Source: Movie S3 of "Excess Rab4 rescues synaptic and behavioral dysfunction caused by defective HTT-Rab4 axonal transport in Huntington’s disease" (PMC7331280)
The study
The authors use Drosophila larvae, mouse brain extracts and human neurons derived from stem cells to ask which vesicles the Huntington's disease protein huntingtin (HTT) travels with inside axons, and which motors and partner proteins are involved.

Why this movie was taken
It is one of a set of two-colour movies, each pairing two tagged proteins. Dissected, living third-instar larvae express human non-pathogenic HTT tagged with mRFP (red; HTT15Q-mRFP according to the text) and amyloid precursor protein tagged with YFP (APP-YFP, green) in neurons. Overlap of the two colours appears yellow. The view is a single merged panel of larval axons in a segmental nerve, from the mid-region of the larva, with both channels recorded simultaneously through a beam splitter on a widefield fluorescence microscope. There are 150 frames at 500 ms exposure, about 75 s by the methods; no clock is printed. The length of the white scale bar and the cell body and synapse ends are not stated for this movie. The yellow arrow was added by the authors.

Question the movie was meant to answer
How do the HTT and APP signals behave over time in the axons, and what is the relation, if any, between their movements?

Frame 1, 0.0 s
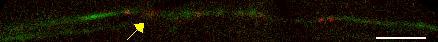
These are axons of living larval neurons, bundled in a segmental nerve. In such axons, APP, a membrane protein, is made in the cell body and enters vesicles that kinesin-1 carries outward along microtubules, while dynein returns cargo toward the cell body. HTT has no membrane anchor; it is cytosolic and associates with vesicles through partners. In other work it acts as a scaffold linking kinesin and dynein to cargo, partly through HAP1. The HTT here has a non-pathogenic polyglutamine length, so the movie probes normal transport: if HTT rides on APP vesicles, the two signals should move together at the same speed, with the same pauses and reversals. Overlap in one frame is weaker evidence, because vesicles in narrow axons can lie closer than widefield optics resolve.

At the start, APP-YFP lines the axons as elongated, uneven streaks, probably many unresolved vesicles plus other axonal membrane. HTT-mRFP is sparser: two neighbouring puncta stand out with little APP signal, so some HTT seems to sit apart from detectable APP. Near the arrowed stretch, weak HTT signal lies beside or over APP, a candidate for shared cargo. A single frame cannot show which puncta are moving, and the outward direction is not given.

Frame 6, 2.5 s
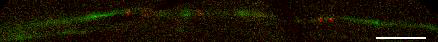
One APP-carrying vesicle, or a tight group, is probably being pulled along its axon by a motor while most other cargo stays put. In the axon beyond the HTT pair, a patch of APP-YFP shifts steadily toward that pair over the first 2 s, covering a bit less than one scale-bar length, then advances little in the last half second. Such sustained one-way travel fits microtubule transport better than diffusion, but whether kinesin or dynein drives it is unknown because the axon's polarity is not given. No clear HTT-mRFP travels with it, so HTT is either absent from this cargo or too sparse to detect.

The two HTT puncta hold their positions and spacing, as do the HTT spots near the arrowed stretch and the APP patch and long streak beside them. These could be paused vesicles or anchored material. Weak HTT signal still lies near APP there, but without shared movement the overlap cannot establish shared cargo.

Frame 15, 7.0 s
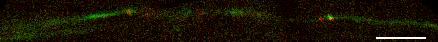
The APP cargo that was already moving runs along its axon until it reaches the stationary HTT pair, then stops. After a slower stretch at 3–4 s, the APP-YFP patch speeds up, covering about one scale-bar length in all by 6 s, so the earlier slowing was only a brief lull. It lands between the two HTT puncta and has barely shifted by 7 s. It also becomes shorter and brighter on stopping, probably because motion no longer smears it during the exposure.

The nearer HTT punctum now overlaps APP, but this overlap came from APP arriving at HTT that had not moved, not from the two travelling together. The HTT may mark a stalled vesicle or other obstruction that halts passing cargo, or the APP vesicle may associate with HTT there; it could also be chance proximity, even in a neighbouring axon. Leaving together would be the telling test.

Near the arrowed stretch, the HTT spots stay put while a separate, fainter APP unit slides past the weak one toward the long APP streak, covering about 0.4 of a scale-bar length without detectable HTT. It heads the same way as the first cargo, so APP is being hauled in that direction at two places along the nerve.

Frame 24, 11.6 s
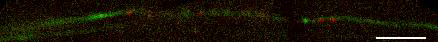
The moving APP cargo leaves the HTT pair behind, so this overlap was a passing encounter rather than shared transport. After its pause, the APP-YFP spot edges past the second HTT-mRFP punctum by about 8.6 s, creeps until about 10 s, then jumps clear by 11.1 s and pauses again. It covers about half a scale-bar length in its original direction, while both HTT puncta stay in place and no HTT signal detectably goes with it.

The stop at 7 s was therefore a pause in stop-and-go motion, and the HTT site is not an absolute block. The slow passage could reflect crowding, a motor switching tracks or a brief tether, but the cargo also lingers beyond the pair, and it could lie in a neighbouring axon.

Near the arrowed stretch, the second, fainter APP unit passes the fixed HTT spot at about 8 s and enters the long APP streak, covering about 0.6 of a scale-bar length. The changing overlap there is another passing encounter, because the HTT stays behind. In the diffuse region between the two sites, an APP patch swings away from the arrowed stretch until about 9 s and then back, by a quarter to 0.4 of a scale-bar length each way, probably a third cargo whose motors alternate.

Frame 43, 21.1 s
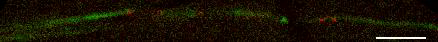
The APP cargo repeats its stop-and-go transport well clear of the HTT pair, so stopping does not require that site. The APP-YFP spot holds still until about 14.6 s, then moves on in its original direction, covering about 0.4 of a scale-bar length by 21.1 s with a slower stretch at 18–19.6 s. It does not reverse, which supports sustained motor bias along one microtubule polarity. The pauses probably reflect motors detaching and rebinding, opposing motors briefly balancing, or local crowding, none of which the movie can separate. No HTT-mRFP detectably leaves with it, and both HTT puncta keep their places, which further weakens the idea of shared cargo for this vesicle.

Near the arrowed stretch, the fixed HTT spot and the long APP streak stay put, but the weak HTT unit at the arrow itself begins to move. After holding still until about 16 s, it shifts toward the pair, opposite to the APP cargo, by about a fifth of a scale-bar length. APP signal strengthens at the same place as the HTT shifts, by 18–21 s. This is the first hint of HTT and APP moving together, though both signals are weak and the distance short.

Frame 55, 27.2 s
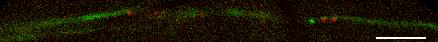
The APP cargo reverses, so this vesicle, or tight group, can travel both ways along its axon. After lingering at its far point, the APP-YFP spot creeps back toward the HTT pair until about 24.2 s, runs nearly half a scale-bar length by 26.2 s, then slows just short of the nearer punctum. It blurs and dims during the run and sharpens on slowing, as a fast object would. The earlier sustained bias toward one microtubule polarity held only for that stretch.

Since fly axonal microtubules are known to point mostly plus-end outward, the turn probably reflects a switch between kinesin and dynein on the same cargo. In other work HTT helps coordinate such switches, but no HTT-mRFP detectably accompanies this one; sparse tagged HTT or the fly's own untagged protein could be present.

The HTT punctum nearest the returning cargo edges slightly toward its partner, by well under a tenth of a scale-bar length, while the partner stays put. At the arrowed stretch, the weak HTT unit continues a little farther away from the long APP streak until about 24 s, then slips slightly back. APP signal stays within a few hundredths to a tenth of a scale-bar length of it, so the pairing persists but the movement is still too small to prove shared cargo.

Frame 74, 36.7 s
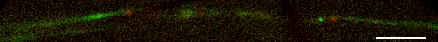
HTT and APP now run together: the mixed unit that began at the arrowed stretch leaves it after about 32 s and travels toward the diffuse region, covering about half a scale-bar length by 36.7 s. HTT-mRFP and APP-YFP keep the same path and timing. This is the behaviour expected if HTT rides on an APP vesicle, and the stationary HTT spots, which show little APP, make spillover between the two signals an unlikely explanation. The widening of mixed signal near the diffuse APP patch at 36.7 s is this cargo arriving.

The APP cargo near the HTT pair behaves differently. After sitting still until about 28.7 s, it advances about a third of a scale-bar length to lie between the puncta by 30.2 s, then jitters and slips partway back. Opposing motors in a near-even contest, or a loose tether, could both produce this.

The HTT punctum it meets first drifts slightly toward its partner and then loses most of its signal within about 1.5 s, around 30–31 s. The partner does not gain a matching amount, so merging is unlikely. Leaving focus, dispersal or fading remain, and the coincidence with APP arrival may be chance. No HTT detectably travels with that APP cargo.

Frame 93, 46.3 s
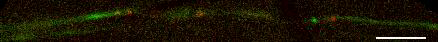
The mixed HTT-APP cargo completes its run and stops in the diffuse region, beside a fixed HTT spot, at about 38 s. The compact HTT signal with APP that persists there is therefore cargo that arrived together and then paused. A separate APP unit, without clear HTT, closes in from the HTT-pair side and reaches the same place at about 39 s, so some APP there may be its own.

On the far side of the arrowed stretch, an HTT cargo runs along the long APP streak toward the fixed HTT spot, covering nearly one scale-bar length between 41 and 46.3 s. Weak APP moves with it, a second probable case of shared transport, less certain because it crosses APP-rich axon. An APP-only unit runs the opposite way along the streak at 37–42 s.

The APP cargo near the pair makes a full out-and-back excursion: from 38.3 s it runs away from the HTT site in its original direction, covering about 0.6 of a scale-bar length by 41.3 s, turns, and regains most of that by 46.3 s. Loose tethering fits such excursions poorly; alternating kinesin and dynein is likelier. No HTT detectably shares either leg. A further APP cargo peeks in beyond the pair at about 44–45 s.

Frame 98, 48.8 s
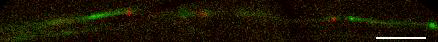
The first APP cargo keeps travelling in its return direction and passes the HTT site without stopping, so that site does not consistently hinder it. After a slow first half second, the APP-YFP spot speeds up, overlaps the remaining HTT-mRFP punctum at about 47.3–47.8 s and is clear of it by 48.3 s, covering about three-quarters of a scale-bar length in all. One motor type probably dominates during this run. HTT holds its place and none detectably leaves with APP, so their brief overlap again reflects passing, possibly between neighbouring axons.

A compact APP cargo enters beyond the pair from about 48.3 s and edges toward the first, so APP cargoes move in opposing directions at the same time. It carries no clear HTT.

HTT is travelling elsewhere in the nerve. The HTT cargo with weak APP reaches the fixed HTT spot beside the arrowed stretch at about 48 s, and a second, stronger HTT cargo follows along the APP streak, covering about half a scale-bar length. Both head from the streak toward the pair. In the diffuse region, the paused mixed cargo edges about a tenth of a scale-bar length in the same direction, its HTT and APP still together.

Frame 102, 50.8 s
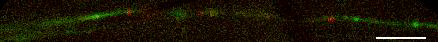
The mixed HTT-APP cargo in the diffuse region resumes transport, leaving the fixed HTT spot beside it. Its HTT-mRFP and APP-YFP move together by about a fifth of a scale-bar length by 50.3 s, away from the arrowed stretch. The spot that becomes distinct from 49.8 s is this cargo separating from its stationary neighbour, and the joint departure makes chance overlap unlikely.

On the APP streak, the stronger HTT cargo runs on in the same direction, covering about 0.6 of a scale-bar length. Weak APP seems to move with it, though the APP-rich streak makes that hard to isolate. At about 0.3 of a scale-bar length per second, HTT here moves as fast as APP cargoes do.

Beyond the HTT punctum, the first APP cargo hesitates, edging back toward the punctum until 49.8 s and turning away again by 50.8 s. Meanwhile the second APP cargo accelerates toward it, covering about a third of a scale-bar length. An APP vesicle gaining speed while a neighbour hesitates suggests that motor activity is set on each vesicle, rather than by conditions along the nerve. Neither carries detectable HTT, and the remaining HTT punctum barely shifts.

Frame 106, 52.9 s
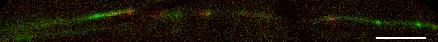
The mixed HTT-APP cargo reverses, and both proteins turn together: after reaching its farthest point, it runs back toward the fixed HTT spot by about a fifth of a scale-bar length, HTT-mRFP and APP-YFP in step. Two independent cargoes would be unlikely to turn at the same moment, so this is strong evidence that they share one carrier, probably with kinesin and dynein both attached.

On the APP streak, the stronger HTT cargo keeps running toward the fixed HTT spot beside the arrowed stretch, covering a little over half a scale-bar length. It tints the streak with mixed signal as it passes, and APP may travel with it.

Beyond the HTT punctum, the first APP cargo recovers from its hesitation and resumes its run away from the punctum. It barely moves until 51.3 s, takes its largest step by 51.8 s, then slows, covering a little under half a scale-bar length. The second cargo loses its run toward the punctum: it edges on until 51.3 s, slips back about a tenth of a scale-bar length, then holds from 52.3 s. One motor team probably re-engages on the first while opposing motors stall the second. Neither carries detectable HTT. Weak APP overlaps the stationary punctum, probably residual axonal APP.

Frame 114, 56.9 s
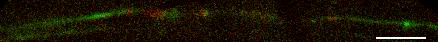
The stronger HTT cargo passes the fixed HTT spot beside the arrowed stretch at about 54 s and reaches the far side of it by about 56 s, covering about 0.8 of a scale-bar length. This arrival explains why HTT there becomes broader and stronger, and why HTT briefly bridges the gap at 54.4–54.9 s. The APP patch nearby does not move with it, and the cargo's own APP is now hard to see. In the diffuse region, the mixed HTT-APP cargo pauses beside the fixed HTT spot, its two signals still together.

Beyond the HTT punctum, the second APP cargo ends its stall and creeps toward the punctum, covering about a quarter of a scale-bar length with its quickest part around 54.4–55.4 s. The opposing pull was therefore temporary, probably because its motors for that direction re-engaged.

The first APP cargo dashes away from the punctum and dims as it blurs, about 0.4 of a scale-bar length in a second from 52.9 s, then overlaps the second by 54.4 s. A fainter APP unit emerges on the far side at 54.9–56.4 s, probably the first having passed it. The HTT punctum stays put, and no HTT detectably follows either APP cargo.

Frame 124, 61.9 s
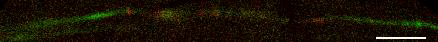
The mixed HTT-APP cargo reverses again with both proteins in step, running about a fifth of a scale-bar length away from the fixed HTT spot in the diffuse region, mostly at 57.5–61 s. Both signals are similarly strong here, unlike the nearly pure HTT of the stationary spots, so the overlap is not spillover. This is another turn shared by HTT and APP, and fits a single carrier.

The HTT-mRFP punctum that had held its place all movie now creeps toward the arrowed stretch, covering a bit over a quarter of a scale-bar length, mostly after 59.4 s, so it was not permanently anchored. Its one-way movement suggests slow motor transport. No bright APP goes with it, so HTT can also move without detectable APP.

Among the APP cargoes beyond it, the bright second cargo edges toward the punctum until 57.9 s, and by 58.4 s a fainter unit sits ahead of it. This could be a vesicle leaving a tight group, or the lost first cargo emerging from overlap, which its path favours. Both hold still until 60.4 s, then shift away from the punctum; the brighter one covers about a third of a scale-bar length, probably after a motor switch. Neither carries detectable HTT.

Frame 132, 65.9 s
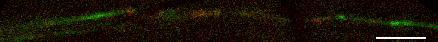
Several APP cargoes now run together toward the HTT-mRFP punctum, ending the opposite shift seen just before. The leading APP-YFP unit, distinct from 62.4 s, covers a little over one scale-bar length by 65.9 s, slowing as it nears the punctum. A second follows more slowly, covering about 0.4. A third enters by 63.9 s, speeds up after 64.4 s and nears the second by 65.9 s. The same direction at different speeds fits one motor type pulling separate vesicles, though a regional influence on direction remains possible. None carries detectable HTT, and the HTT punctum has largely stopped its creep.

Meanwhile HTT runs the other way. The broad HTT cargo parked just past the arrowed stretch sets off across the diffuse region and covers about 0.7 of a scale-bar length, reaching the fixed HTT spot by 65.4–65.9 s. The APP patch stays behind, and only weak APP, not clearly above background, follows the cargo, so this HTT may ride on a different vesicle class or on one with little APP. At about 0.2 of a scale-bar length per second, it is fast transport rather than a creep.

The mixed HTT-APP cargo beyond hardly moves, its two signals still together.

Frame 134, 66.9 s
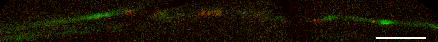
The APP cargoes keep running toward the HTT-mRFP punctum, so their shared directional bias persists. The leading APP-YFP unit, which had been slowing, barely moves at first, then speeds up in the last half second; it covers about a quarter of a scale-bar length in all and stretches out beside the punctum. The second and third, no longer resolved, advance more steadily by about a quarter and tighten into one compact, bright unit. They could be travelling as a cluster under the same motor type, or simply overlapping in neighbouring axons; only a later split would tell.

The HTT punctum stays put, so its closeness to the leading cargo again comes from APP approaching.

In the diffuse region, the travelling HTT cargo leaves the fixed HTT spot and continues toward the punctum by about 0.15 of a scale-bar length, until it meets the paused mixed HTT-APP cargo and the two form one HTT-rich bar. It moves opposite to the APP cargoes. The APP patch stays behind and fades, and no clear APP runs with the travelling HTT, in contrast to the mixed cargo it has reached.

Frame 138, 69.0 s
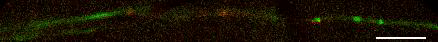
The APP cluster splits, showing that it held at least two separate APP cargoes rather than one bound unit. By 68.0 s one APP-YFP unit stops while the other runs on toward the HTT-mRFP punctum, slowing after 68.5 s about half a scale-bar length ahead. Motors on the stopped cargo probably disengaged or met opposition while its neighbour's kept pulling. Which of the two stopped is unclear, because one may have overtaken the other. The leading cargo advances by about a quarter and overlaps the punctum by 69.0 s. HTT shifts far less, so this is again APP arriving at HTT, with joint departure still untested.

In the diffuse region, the travelling HTT cargo passes through the position of the mixed HTT-APP cargo and advances about a third of a scale-bar length toward the punctum. The mixed cargo edges the same way by about 0.15, HTT and APP together, so the two overlap at 68–69 s and cannot be told apart there. The travelling HTT moves opposite to the APP cargoes and has no distinct APP partner.

Alongside the fixed streak, a faint APP patch, probably in a neighbouring axon, drifts about half a scale-bar length in the APP cargoes' direction, without clear HTT.

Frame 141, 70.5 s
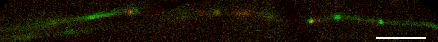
The mixed HTT-APP cargo and the travelling HTT cargo part after overlapping, in opposite directions. The mixed cargo turns back toward the arrowed stretch by about 0.15 of a scale-bar length, HTT-mRFP and APP-YFP once more reversing together. The travelling HTT continues toward the punctum by about 0.4, without a distinct APP partner. HTT is thus found on at least two kinds of moving cargo, one with clear APP and one with little or none.

Beyond the punctum, two APP cargoes keep moving toward the arrowed stretch. The middle APP-YFP cargo covers almost 0.4 of a scale-bar length toward the HTT punctum, while the one that had stopped behind it stays put. Their widening gap confirms that they are separate cargoes under different motor engagement.

The leading APP cargo slows over about a tenth of a scale-bar length and settles on the HTT punctum as one compact mixed spot by 70.0 s. This is the tightest overlap so far at that site, but APP arrived there and the pair has barely moved since, so binding remains untested.

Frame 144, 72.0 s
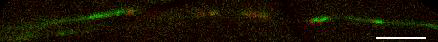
The middle APP cargo catches up with the leading one, so its motors stay engaged while the leader remains stalled at the HTT-mRFP punctum. The APP-YFP unit covers about 0.3 of a scale-bar length, and by 72.0 s the two form one elongated unit with HTT mainly at the end nearer the arrowed stretch. The leader itself begins to slip back, away from the arrowed stretch, in the last half second. Earlier close approaches split or passed, so this may be overlap rather than fusion or binding. HTT did not move with either cargo. The third APP cargo holds still until 71.5 s, then shifts slightly toward them.

In the diffuse region, the mixed HTT-APP cargo continues back toward the arrowed stretch by about a tenth of a scale-bar length, its two signals in step. The travelling HTT cargo advances the opposite way by another 0.15 or so, without a distinct APP partner.

Beside the arrowed stretch, an APP unit arrives at the fixed HTT spot, having come from the diffuse-region side, and merges with the end of the streak. The HTT does not travel with it, so this is one more passing encounter.

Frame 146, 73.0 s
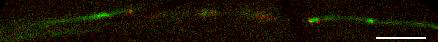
Two APP cargoes probably cross at the HTT-mRFP punctum. At 72.5 s the elongated APP-YFP unit draws up into one compact spot, and by 73.0 s it comes apart: a bright spot has moved a bit over a tenth of a scale-bar length toward the arrowed stretch, while a fainter unit lies on the other side, moving away. The simplest reading is that the middle cargo keeps running as the former leader turns back past it, though two cargoes that met and rebounded would look similar. Opposing directions on neighbouring vesicles again point to motor activity set on each. HTT stays behind, so the tight overlap was not a firm, shared attachment.

The third APP cargo has resumed its run toward the punctum, advancing steadily by about 0.17, probably after its motors re-engaged. In the diffuse region, the travelling HTT cargo moves another 0.2 or so the other way, still without a distinct APP partner, while the mixed HTT-APP cargo behind it pauses with both signals together.

Beside the arrowed stretch, the APP unit passes the fixed HTT spot and moves on into the long streak while HTT stays put, so that contact was transient.

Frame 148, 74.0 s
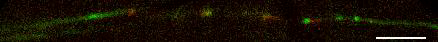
An APP cargo pulls past the HTT-mRFP punctum toward the arrowed stretch, completing another encounter without joint departure. This is probably the former middle cargo. The APP-YFP spot advances a little over a tenth of a scale-bar length, mostly by 73.5 s, and the HTT that lay beside it is behind it by 74.0 s. One fixed HTT-APP unit would not swap order like this, although chance overlap between neighbouring axons could also hide HTT's true partner.

The fainter APP unit continues the opposite way, away from the punctum, by about a quarter of a scale-bar length. It is probably the former leader, which had paused at the punctum and turned back. The third cargo keeps running toward the punctum, by almost 0.3, so neighbouring APP vesicles again move oppositely.

In the diffuse region, the mixed HTT-APP cargo moves a little farther back toward the arrowed stretch, its two signals still together, while the travelling HTT advances another 0.1 or so the other way. The APP unit in the long streak runs on, away from the stationary HTT spot.

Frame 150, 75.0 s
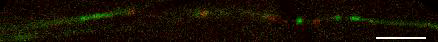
The APP cargo that passed the HTT-mRFP punctum pulls clear of it, so this encounter, like the earlier ones there, ends without joint departure. The APP-YFP spot runs steadily on toward the arrowed stretch by about 0.15 of a scale-bar length while HTT stays put, clearly widening their gap. The two cargoes behind it barely move: the third ends its run and the fainter unit ends its opposite shift, probably through motor disengagement on each.

In the diffuse region, the mixed HTT-APP cargo edges back slightly farther, reaching almost where it had paused at 55 s, with HTT and APP within a few hundredths of a scale-bar length. The small offset of its APP is no larger than the scatter of the two signals. The travelling HTT creeps only slightly further the other way.

As the recording ends, the two proteins have shown mixed relations. One HTT-APP cargo travelled, paused and reversed as a pair, and two HTT cargoes carried probable weak APP. The brighter APP cargoes near the punctum ran without detectable HTT, and that punctum moved without detectable APP. HTT is therefore likely on only some APP vesicles, though untagged or sparse HTT could hide on the others.

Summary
In these larval axons, vesicles carry the membrane protein APP along microtubules, probably pulled by opposing kinesin and dynein. HTT has no membrane anchor and can join such traffic only through partners. One mixed cargo carries both: it edged from the arrowed stretch from about 16 s, ran about 0.75 of a scale-bar length at 32–38 s, paused beside a fixed HTT spot, then moved out and back twice between 48 and 75 s with both signals in step. Two HTT cargoes with probable weak APP ran along the APP streak at 41–55 s; the stronger paused past the arrow, then crossed the diffuse region at 61–75 s with little visible APP. Other APP cargoes ran without detectable HTT. The brightest reached a stationary HTT pair by 6 s, passed it by 11 s, reversed by 27 s, shuttled there, and left at 47–48 s. Several more converged on the remaining HTT punctum at 62–72 s, and one passed it by 75 s. The axons' polarity is unstated, so no run can be assigned to either motor.

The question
HTT and APP move together on some cargoes but not on most of the visible APP. On the mixed cargo, HTT and APP share pauses, runs and reversals (turns at about 50, 57 and 69 s), and their positions, followed separately, stay within a few hundredths of a scale-bar length. Stationary HTT shows little APP and moving APP shows little HTT, so spillover does not explain this. It fits HTT riding on an APP vesicle, though a movie at this resolution cannot prove binding. By contrast, overlaps at the HTT pair arose when APP arrived and ended when APP left alone (7–11, 47–48 and 70–75 s). At 27.2 s the returning APP cargo carries no HTT, while the mixed unit sits at the arrowed stretch; at 69.0 s APP overlaps the HTT punctum, and by 75.0 s has left it behind. Moving HTT can be as fast as APP, about 0.2–0.3 of a scale-bar length per second.

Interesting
First, the mixed cargo kept HTT through several reversals. HTT may stay bound while kinesin and dynein alternate, as expected of a scaffold; in cultured neurons, Akt phosphorylation of HTT regulates axonal APP transport (PMC7269668). The shared turns are clear; their cause is a guess. Tracking such cargo after lowering HTT or either motor, in axons of known polarity, would test it.

Second, many APP cargoes reversed without detectable HTT, and some HTT ran with little APP. HTT may mark a subset of APP vesicles and also use another class, or sparse and untagged fly HTT may hide the overlap. Tagging endogenous HTT alongside candidate markers, such as Rab proteins, would test it.

Third, APP-only units crossing the arrowed stretch went one way, while mixed and HTT-rich cargoes there mostly went the other. HTT could bias direction, but low confidence is warranted: the cargoes are few, the mixed one reversed, and several axons overlap. Single-axon labelling with polarity marked would test it.

